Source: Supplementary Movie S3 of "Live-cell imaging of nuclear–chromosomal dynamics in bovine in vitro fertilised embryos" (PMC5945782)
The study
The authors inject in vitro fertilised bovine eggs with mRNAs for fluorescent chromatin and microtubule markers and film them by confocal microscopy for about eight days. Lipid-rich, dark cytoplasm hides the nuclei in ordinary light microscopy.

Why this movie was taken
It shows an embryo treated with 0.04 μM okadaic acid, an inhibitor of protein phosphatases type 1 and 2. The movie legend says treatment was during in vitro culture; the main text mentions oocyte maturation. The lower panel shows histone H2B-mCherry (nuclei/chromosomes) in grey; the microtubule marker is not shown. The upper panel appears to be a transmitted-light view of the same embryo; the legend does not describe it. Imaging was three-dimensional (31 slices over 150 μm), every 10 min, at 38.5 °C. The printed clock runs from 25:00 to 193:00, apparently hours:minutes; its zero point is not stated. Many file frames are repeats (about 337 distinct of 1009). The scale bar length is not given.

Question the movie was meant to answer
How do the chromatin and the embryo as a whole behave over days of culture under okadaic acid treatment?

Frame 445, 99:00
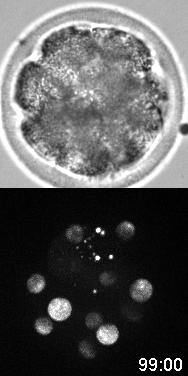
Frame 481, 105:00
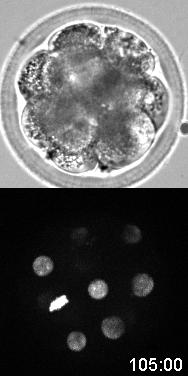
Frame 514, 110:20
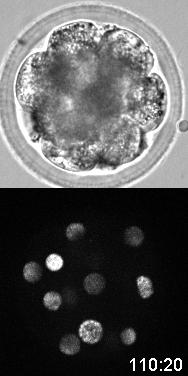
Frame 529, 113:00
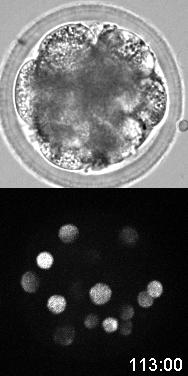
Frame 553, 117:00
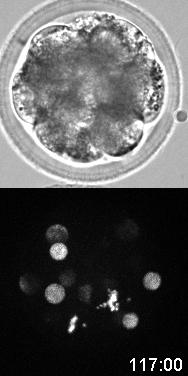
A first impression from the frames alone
Chromosome texture soon after prophase differs between a clean and a failing mitosis. At 111:20 the cell that later divides cleanly shows thick, worm-like chromatin pieces in one loose cluster. At 116:20 the cell that later fails shows round grains with outliers. The difference appears within about an hour of condensation, before any long arrest. Grains could be single chromatids, short fragments from under-replicated or broken DNA, or hypercondensed chromosomes. Cattle have 60 chromosomes, so a grain count could discriminate: well above 60 would favour separated chromatids, and well above 120 would favour breakage. If it holds in more cells, early texture would predict fate hours ahead. This is one cell of each kind, and spindle orientation differs.

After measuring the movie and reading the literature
Stray chromatin dots early in some failing divisions
In one drug-treated cow embryo, stray chromatin dots within 40 minutes of condensation were seen in two of three divisions that went wrong and in none of four that went well, but a third failing cell began tidily and the dotted cell later lined up its chromosomes, so too few cells exist to call the dots a warning sign.

The tests that would settle this could not be run: there are no centromere or microtubule labels, no original stacks, no blinded scoring and no untreated movie that preserves fine grains.

What is seen is narrower than the first reader's claim. In one okadaic-acid-treated bovine embryo, a lower cell shows a rosette of thick threads 20-40 minutes after condensing and divides by 112:00. A central cell, condensed at 115:40, shows round grains with stray dots at the same stage. The dots are real in successive frames. The thread-versus-grain contrast is weak: elongation values overlap and much chromatin is clipped.

I compared seven traceable mitoses at equal times. At thresholds of 30-40% of peak, detached bodies at 20-40 minutes occurred in 2 of 3 abnormal cells and 0 of 4 clean ones (Fisher p = 0.14, outcomes known to the scorer). At lower thresholds one abnormal cell loses its bodies and two clean cells gain stray counts. The direction therefore agrees with the reader, but the count is too small to call a predictor. It is not a necessary sign: the lower-left neighbour was a tidy band within 20 minutes, stayed a plate for six hours and scattered at about 121:00. A dim left cell may be a second miss and was excluded.

The early state is also not final. The central cell's chromatin forms a compact band by 119:00 and again at 121:20, with some outliers remaining, and spreads widely only near 126:00, ten hours after condensing. I infer that most grains are whole, short chromosomes aligning late. Individual bodies were not followed into the plate, so single chromatids or a few broken pieces are not excluded. A grain count cannot decide: simulated clusters of 30 to 240 bodies show the same 12-14 peaks. The drug as cause is untested here, since no matched untreated cell was measurable.

The source paper counts misaligned chromosomes as abnormal segregation and reports it in 24/26 embryos at this dose against 10/22 untreated. Supplementary Fig. S1 shows this embryo at 116:40 without comment and arrows it at 125:00. I found no texture or fate analysis there. The nearest known result opened is scattering after prolonged metaphase arrest in human cells (PMC3149067). What remains new is a seven-cell tally and one cell's course from grains to plate to scatter.

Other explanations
1. Early loss of sister cohesion, giving single chromatids: ~13%. For: SGO1 loss in bovine fibroblasts gives scattered, hypercondensed chromatids, and that paper cites okadaic acid separating chromatids early in mouse oocytes (PMC3760824). Isolated bodies carry ~1.0-2.8% of clipped total light, against expected means 1.7% per chromosome and 0.8% per chromatid, but clipping biases this upward. Against: sustained plate later.
2. Viewing angle, projection and clipping alone: ~12%. For: explains much of the worm/round contrast and E versus L. Against: stray dots recur in successive frames.
3. Broken or under-replicated DNA: ~8%, more for one or two dots only. Against: most material congresses. No damage marker, so untested.
4. Apoptosis at 116:20: ~2%. Against: an ordered plate follows.

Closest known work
Nearest opened: PMC3149067 (passages), human cells: a plate held too long scatters by uncoordinated cohesion loss, after five perturbations. Same: plate then scatter (LL; late C). Differs: no embryo, no okadaic acid, no early grain comparison.
PMC5945782 (passages): same embryo; misalignment scored, texture not analysed.
PMC3760824 (passages): bovine SGO1 loss gives scattered hypercondensed chromatids, by RNAi and fixed spreads.
PMC6398977 (passages): PP2A-B56 pools, graded misalignment, human cells.
PMC9643329 (passages): human first mitosis ~135 min to anaphase with lagging chromosomes.
Not opened, search abstracts only: PMC9101661 (delayed polar chromosomes), PMC6972754, PMC7618924, PMC10307639.
Left as new: only the 2/3 versus 0/4 tally of early stray bodies, and one cell's sequence from grains to plate to scatter, in one embryo.

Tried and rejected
My first draft claimed that graininess does not predict failure. A matched seven-cell test gave 2/3 abnormal and 0/4 clean, so that claim was too wide and is withdrawn; only 'not necessary' is kept. Grain counting: simulated counts flat from 30 to 240 bodies. Thread elongation: overlapping. Light fraction per grain: clipped and depth-dependent. S4/S2 as texture controls: failed the degradation test. Repeated frames: kept frames 471-639 all differ. Field jump at frame 551: allowed for in tracking.

